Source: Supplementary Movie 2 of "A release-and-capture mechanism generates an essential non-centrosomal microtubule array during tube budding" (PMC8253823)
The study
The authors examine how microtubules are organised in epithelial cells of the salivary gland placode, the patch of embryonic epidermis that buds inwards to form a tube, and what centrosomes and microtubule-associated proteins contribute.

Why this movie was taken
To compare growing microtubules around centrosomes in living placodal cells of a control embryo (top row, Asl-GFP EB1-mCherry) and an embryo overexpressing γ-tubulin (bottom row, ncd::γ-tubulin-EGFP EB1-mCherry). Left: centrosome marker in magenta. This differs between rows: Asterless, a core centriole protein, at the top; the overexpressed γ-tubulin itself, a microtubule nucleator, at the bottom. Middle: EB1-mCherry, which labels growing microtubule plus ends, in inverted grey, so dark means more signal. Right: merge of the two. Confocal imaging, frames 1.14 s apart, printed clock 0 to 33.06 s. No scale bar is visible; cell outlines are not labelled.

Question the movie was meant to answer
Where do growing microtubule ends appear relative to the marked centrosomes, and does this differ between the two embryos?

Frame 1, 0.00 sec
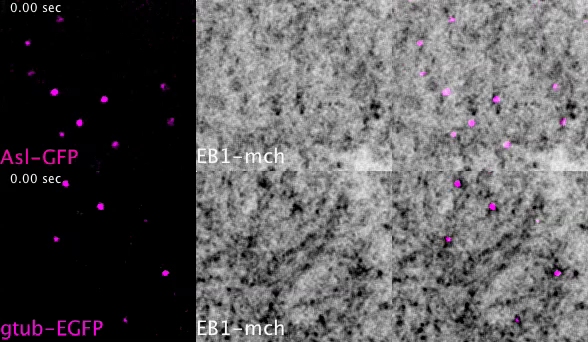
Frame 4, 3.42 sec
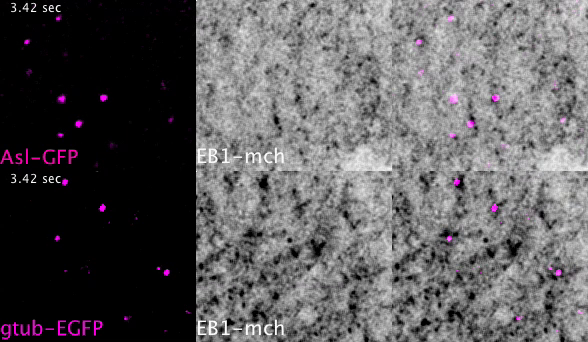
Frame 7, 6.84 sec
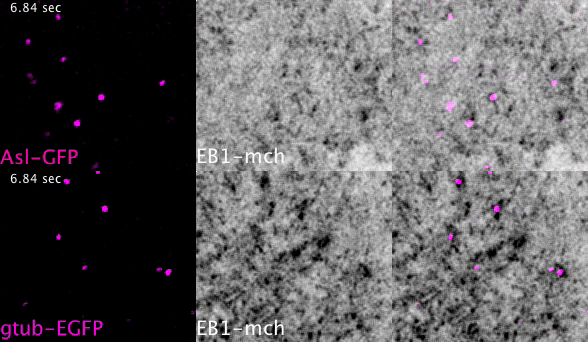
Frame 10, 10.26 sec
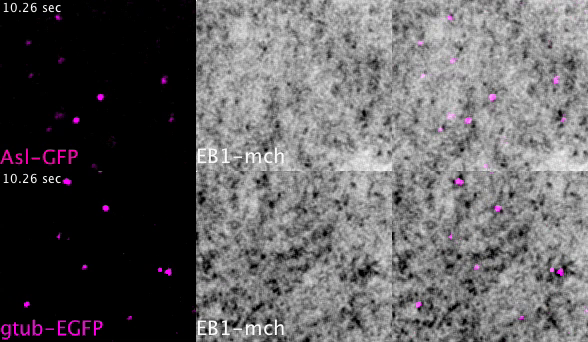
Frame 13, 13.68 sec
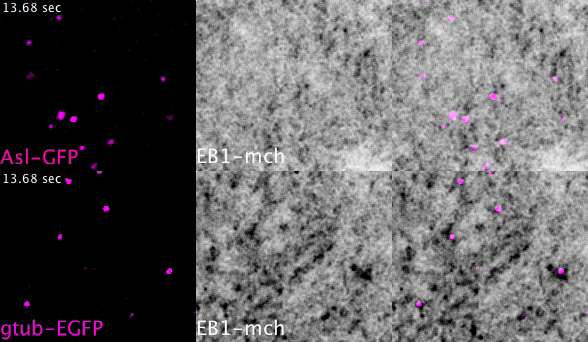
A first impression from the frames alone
The diagonal microtubule tract appears to run between two weak γ-tubulin foci, neither with a dense EB1 aster. Seen: a faint γ-tubulin focus returns to nearly the same place beyond the upper end of the tract (frames 1-3, 14-15, 17-19, 22-23, 27, 29-30). The other weak focus sits near the lower end from frame 7. The line joining them has roughly the same slope as the EB1 tract. In frames 2-3 the long streak ends close to the upper focus, and in frame 17 the two lanes lie along or beside the joining line. The notes treated the upper focus as separate new or vanishing spots. Inference: two weakly loaded centrosomes, or non-centrosomal γ-tubulin sites, could bracket a shared bundle, with microtubules released from each and kept in the bundle. The best-organised growth would then lie next to the weakest γ-tubulin foci. Chance alignment of two dim foci is the main alternative.

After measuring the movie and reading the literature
Aligned microtubule tract between two dim spots, probably chance
In one embryo, one streak of growing microtubule ends lies roughly along the line between two faint γ-tubulin spots, but it runs past one spot, stops short of the other, and grows mainly one way, so there is no evidence that both spots feed it.

Not testable here: whether the two foci are centrosomes, share a cell or depth, or connect to the bundle. There are no membranes, centriole marker or depth. The evidence is one tract and one pair of foci in one embryo.

The parts are real. The tract has a coherent 39-degree axis. The faint upper focus passes threshold in 16 of 30 frames, against at most 8 in 1165 empty boxes, although it wanders. The lower focus appears mostly from frame 7 and matches in brightness another focus that has clear EB1. Neither has measurable EB1 enrichment; the other seven of nine do. The dense surroundings could hide a small aster at the lower one.

The relationship is weak. The tract runs past the lower focus and stops about 1.1 um short of the upper one. It is present before the lower focus is seen and follows neither focus in time. Two of 36 pairs bracket it, the second using a focus with its own EB1. Coincidence is 27% for any pair of nine foci, 6% for the four dimmest and 1.2% for a pair named in advance. The pair was chosen after the tract was seen, so alignment is suggestive at most.

Growth direction was measured after drift correction. At the upper end motion is net towards the upper focus (0.209 and 0.256 at two lags), above the 99th percentile of matched random windows (0.161 and 0.201). Beside the lower focus, and at the upper focus itself, no bias was found. Over the whole tract it is modest, near the 95th-99th percentile, and in the upper lane it fades in the second half. The method detects the obvious comet at the right-hand focus. Net one-way growth gives no support to supply from both ends, but a minority growing down is not excluded.

Using the bar in Suppl. Fig. 4l, the foci are 7.2 um apart. Paired centrosomes in the paper's few line scans are 1-2 um apart and most apices are small, so different cells is likelier, but inferred.

My best explanation is a non-centrosomal bundle oriented by cell geometry, as in fly epidermis (PMC5093320), with foci near its axis by chance. One-sided supply near the lower focus remains possible, and Suppl. Fig. 4l' marks that focus as nucleating. The paper shows the tract without discussing it. Booth 2014 already reported extra-centrosomal apical γ-tubulin and weak Asterless foci at bundle ends in this tissue. What is left as new is a growth bias in one tract.

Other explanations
1. One-sided supply from near L, or from the dense area below it, growing towards U; U unrelated. About 22%. For: growth direction; Suppl. Fig. 4l marks L as nucleating. Against: no EB1 excess and no outward bias at L; tract present before L is seen.
2. The reader's reading, both foci feed one bundle. About 6%. For: near-collinearity, 1.2-6% by chance for the dim foci; U real. Against: no growth detected leaving U, end mismatch, separation, no temporal link.
3. U as a non-centrosomal γ-tubulin site tied to the bundle. About 5%. For: Booth 2014 reports such apical γ-tubulin in normal placodes. Against: net growth is towards U, which is the wrong end for a minus-end site; the source says the transgene product is at centrosomes only.
4. U is noise or compression. About 2%. Against: empty-box test. Display clipping may exaggerate its flicker. Focus brightnesses are mostly weakly correlated, but L with LL is 0.65 and L with LR 0.40, so some shared focus change is possible.

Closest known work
PMC4064686 (Booth 2014, opened in passages), nearest: same tissue; apical γ-tubulin away from Asterless-marked centrosomes, and weak Asterless foci at ends of longitudinal bundles. Differs: normal γ-tubulin, apical-basal bundles, no pair of foci at both ends. Left as new here: only the net one-way EB1 growth in one flat tract.
PMC8253823 (source, opened): same tract in Suppl. Fig. 4l'; release from a centrosome into a non-centrosomal array is its model. No bracket or polarity reported.
PMC5093320 (opened in passages): microtubules and EB1 tracks align with cell shape in fly embryonic epidermis. No γ-tubulin foci in the passages read.
PMC12697561 (opened in passages): centrosomal to non-centrosomal switch in fly germband; no bundle between foci in the passages read.
Abstracts only: PMC4943857, PMC8335404. Searches for an interphase bundle between two centrosomes found no match.

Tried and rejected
U as noise: rejected. Drift as the cause of the bias: drift along the axis about 0.3 px per frame early, bias survives correction. Fluctuating focus brightness gating the tract: no correlation. Endpoint specificity: EB1 score peaks at the L-U midpoint but is broad (20-23 over 15-60 deg), so it only restates where the tract is. Kymographs too noisy for single comets. My first chance figure alone (27%) was too generous to chance; the dim-foci version is 6.1% and the named pair 1.2%. Two lanes as two sides of one cell: unresolved without membranes.

